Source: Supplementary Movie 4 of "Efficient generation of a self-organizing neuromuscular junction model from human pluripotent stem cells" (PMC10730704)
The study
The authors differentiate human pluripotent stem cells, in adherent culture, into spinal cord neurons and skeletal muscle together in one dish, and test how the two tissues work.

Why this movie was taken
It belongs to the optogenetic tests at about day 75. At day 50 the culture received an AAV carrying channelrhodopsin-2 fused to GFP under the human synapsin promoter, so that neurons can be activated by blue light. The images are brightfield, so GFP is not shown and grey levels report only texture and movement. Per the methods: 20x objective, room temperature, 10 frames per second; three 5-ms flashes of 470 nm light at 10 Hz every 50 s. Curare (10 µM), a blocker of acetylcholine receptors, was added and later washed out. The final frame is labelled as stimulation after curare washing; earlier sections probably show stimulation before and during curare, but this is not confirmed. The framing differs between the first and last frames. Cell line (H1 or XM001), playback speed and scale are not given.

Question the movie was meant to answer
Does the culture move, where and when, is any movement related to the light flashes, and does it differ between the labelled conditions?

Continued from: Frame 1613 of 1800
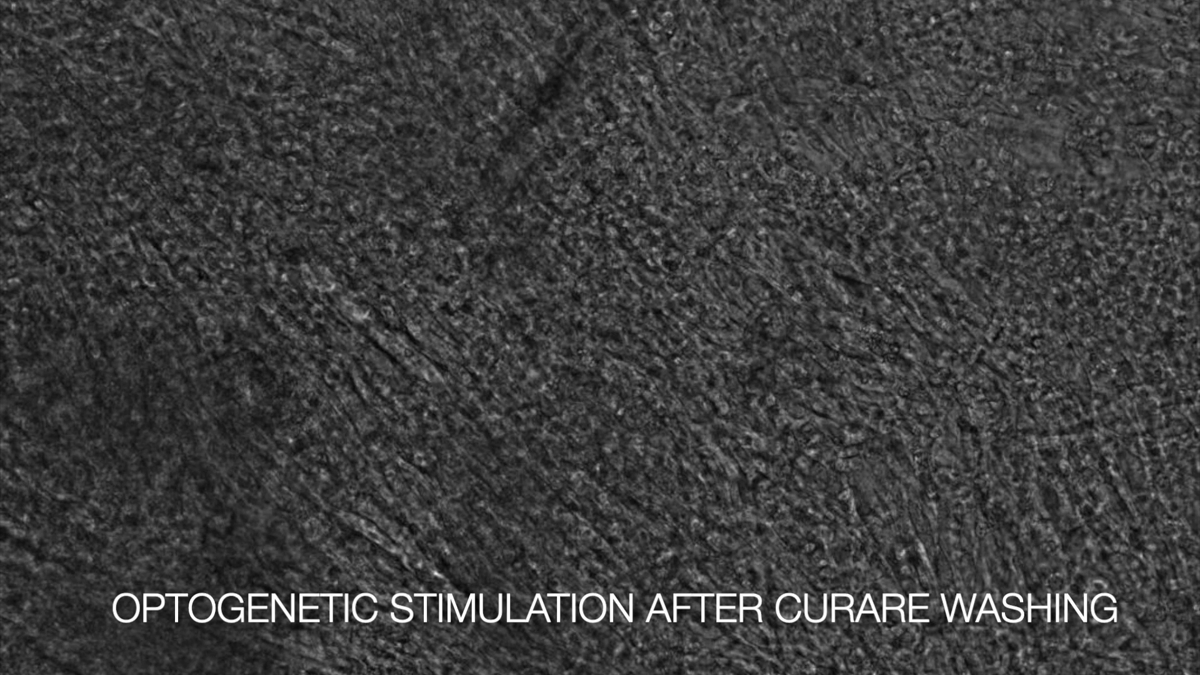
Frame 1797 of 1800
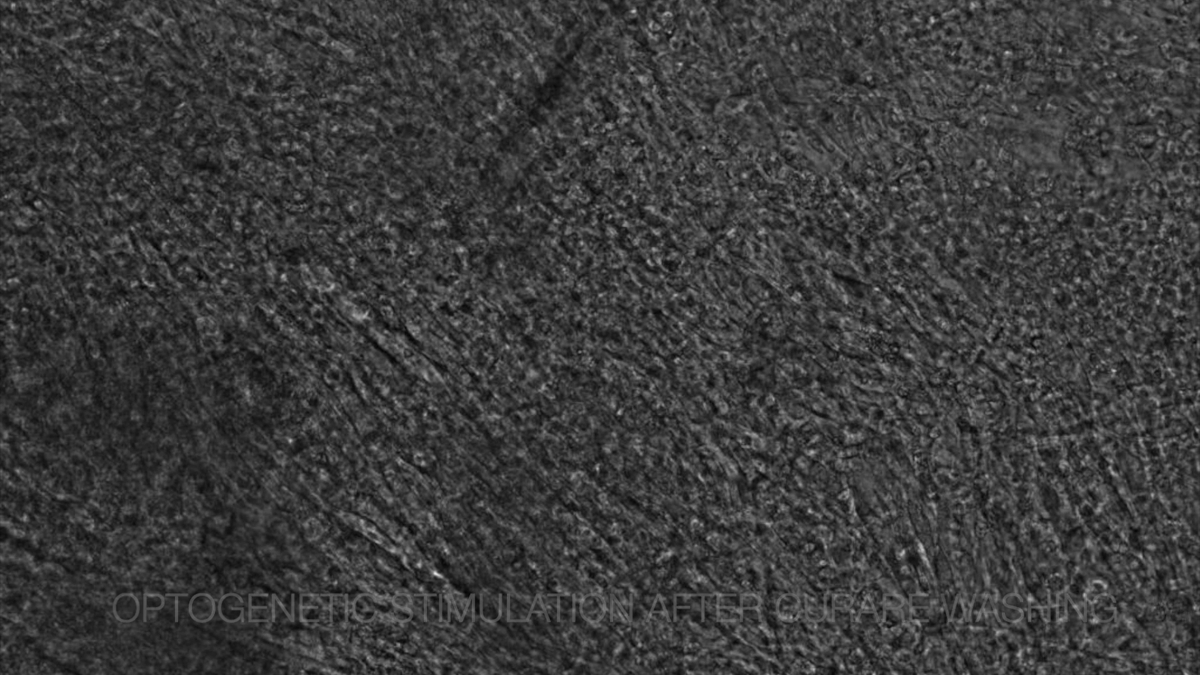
The muscle twitches to the end of the washout section, seven more times up to near frame 1777, at the same 25-frame spacing and about the same size as earlier in the washout. Each contraction relaxes fully, and the bundles finish at resting length as the caption fades. The recovered response therefore neither fades nor turns into a contracture over the whole section.

Across the movie, regular whole-field twitches run through the drug-free section, shrink in curare to a small jerk of a few central fibres, and return at about their former size after washing. This reversible loss is what a circuit using acetylcholine receptors at the neuromuscular synapse should show, with neurons paced by light. The movie does not show the flashes, and brightfield does not show neuronal firing or receptors, so light as the pacemaker and the synapse as the blocked step remain inferences, though strong ones. A marked light trace and a control without light would settle the first.

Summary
This culture joins human spinal neurons and skeletal muscle. Blue light should fire the channelrhodopsin-bearing neurons, whose acetylcholine then makes fibres twitch; curare should block that step at the muscle receptor.

In the section captioned only as stimulation, probably drug-free (to about frame 450), the tissue twitches 17 times, once every 25 frames from near frame 28. Each twitch rises within about three frames, relaxes over about five more, and draws the field together by a fraction of a cell width. In 10 µM curare (about 451–900) the whole-field twitch falls to about a tenth, leaving a small regular jerk of a few central fibres.

After washing (from 901, same field enlarged about 1.75 times) the twitch returns at frame 928 and recurs 34 more times at the same interval. Its size, corrected for scale, is about that of the first section. A near-uniform sideways shift from about 1357, fading by about 1450–1500, is probably passive or from handling. The dark furrow changes between recordings, not within them.

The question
Yes, the culture moves, across most of the field and in brief twitches. Movement differs clearly between conditions: regular in the first section, nearly abolished in curare, restored by washing. This supports transmission through acetylcholine receptors.

Light as the trigger is inferred. No flash is visible, but the interval is constant and the first twitch comes about 27 frames into both the first and the washout recordings. In contrast, untreated day-75 tissue in another movie of this paper twitches irregularly, with gaps of about 4–28 s by its clock, and falls still in curare. In other human cultures, light on synapsin-driven channelrhodopsin evokes contraction, and curare abolishes spontaneous contractions (PMC8346474).

The time scale is unresolved. Trains every 50 s would make one frame 2 s and a twitch over 10 s long, slow for skeletal muscle; one frame per 0.1 s would make the interval 2.5 s, not 50 s.

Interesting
First, curare spares a small central group of fibres, which jerks in every cycle without weakening. Block may be incomplete there, or those fibres may be driven without these receptors, for example by misplaced channelrhodopsin. I am confident of the jerk, not of its cause. A higher dose, or tetrodotoxin to silence the axons, would help separate these.

Second, the first twitch is the largest in both the first and the washout recordings, most clearly at 928. Rested synapses or fibres may respond more strongly at first; my confidence is moderate to low, since part of 928 is a uniform shift. Repeated recordings after graded rests would test it.

Third, the pull gathers where the fibre domains meet the granular region, and its directions differ somewhat after washing. Different fibres may recover to different extents, though the reframed view could contribute. Displacement maps with myosin and receptor staining would show which fibres pull.

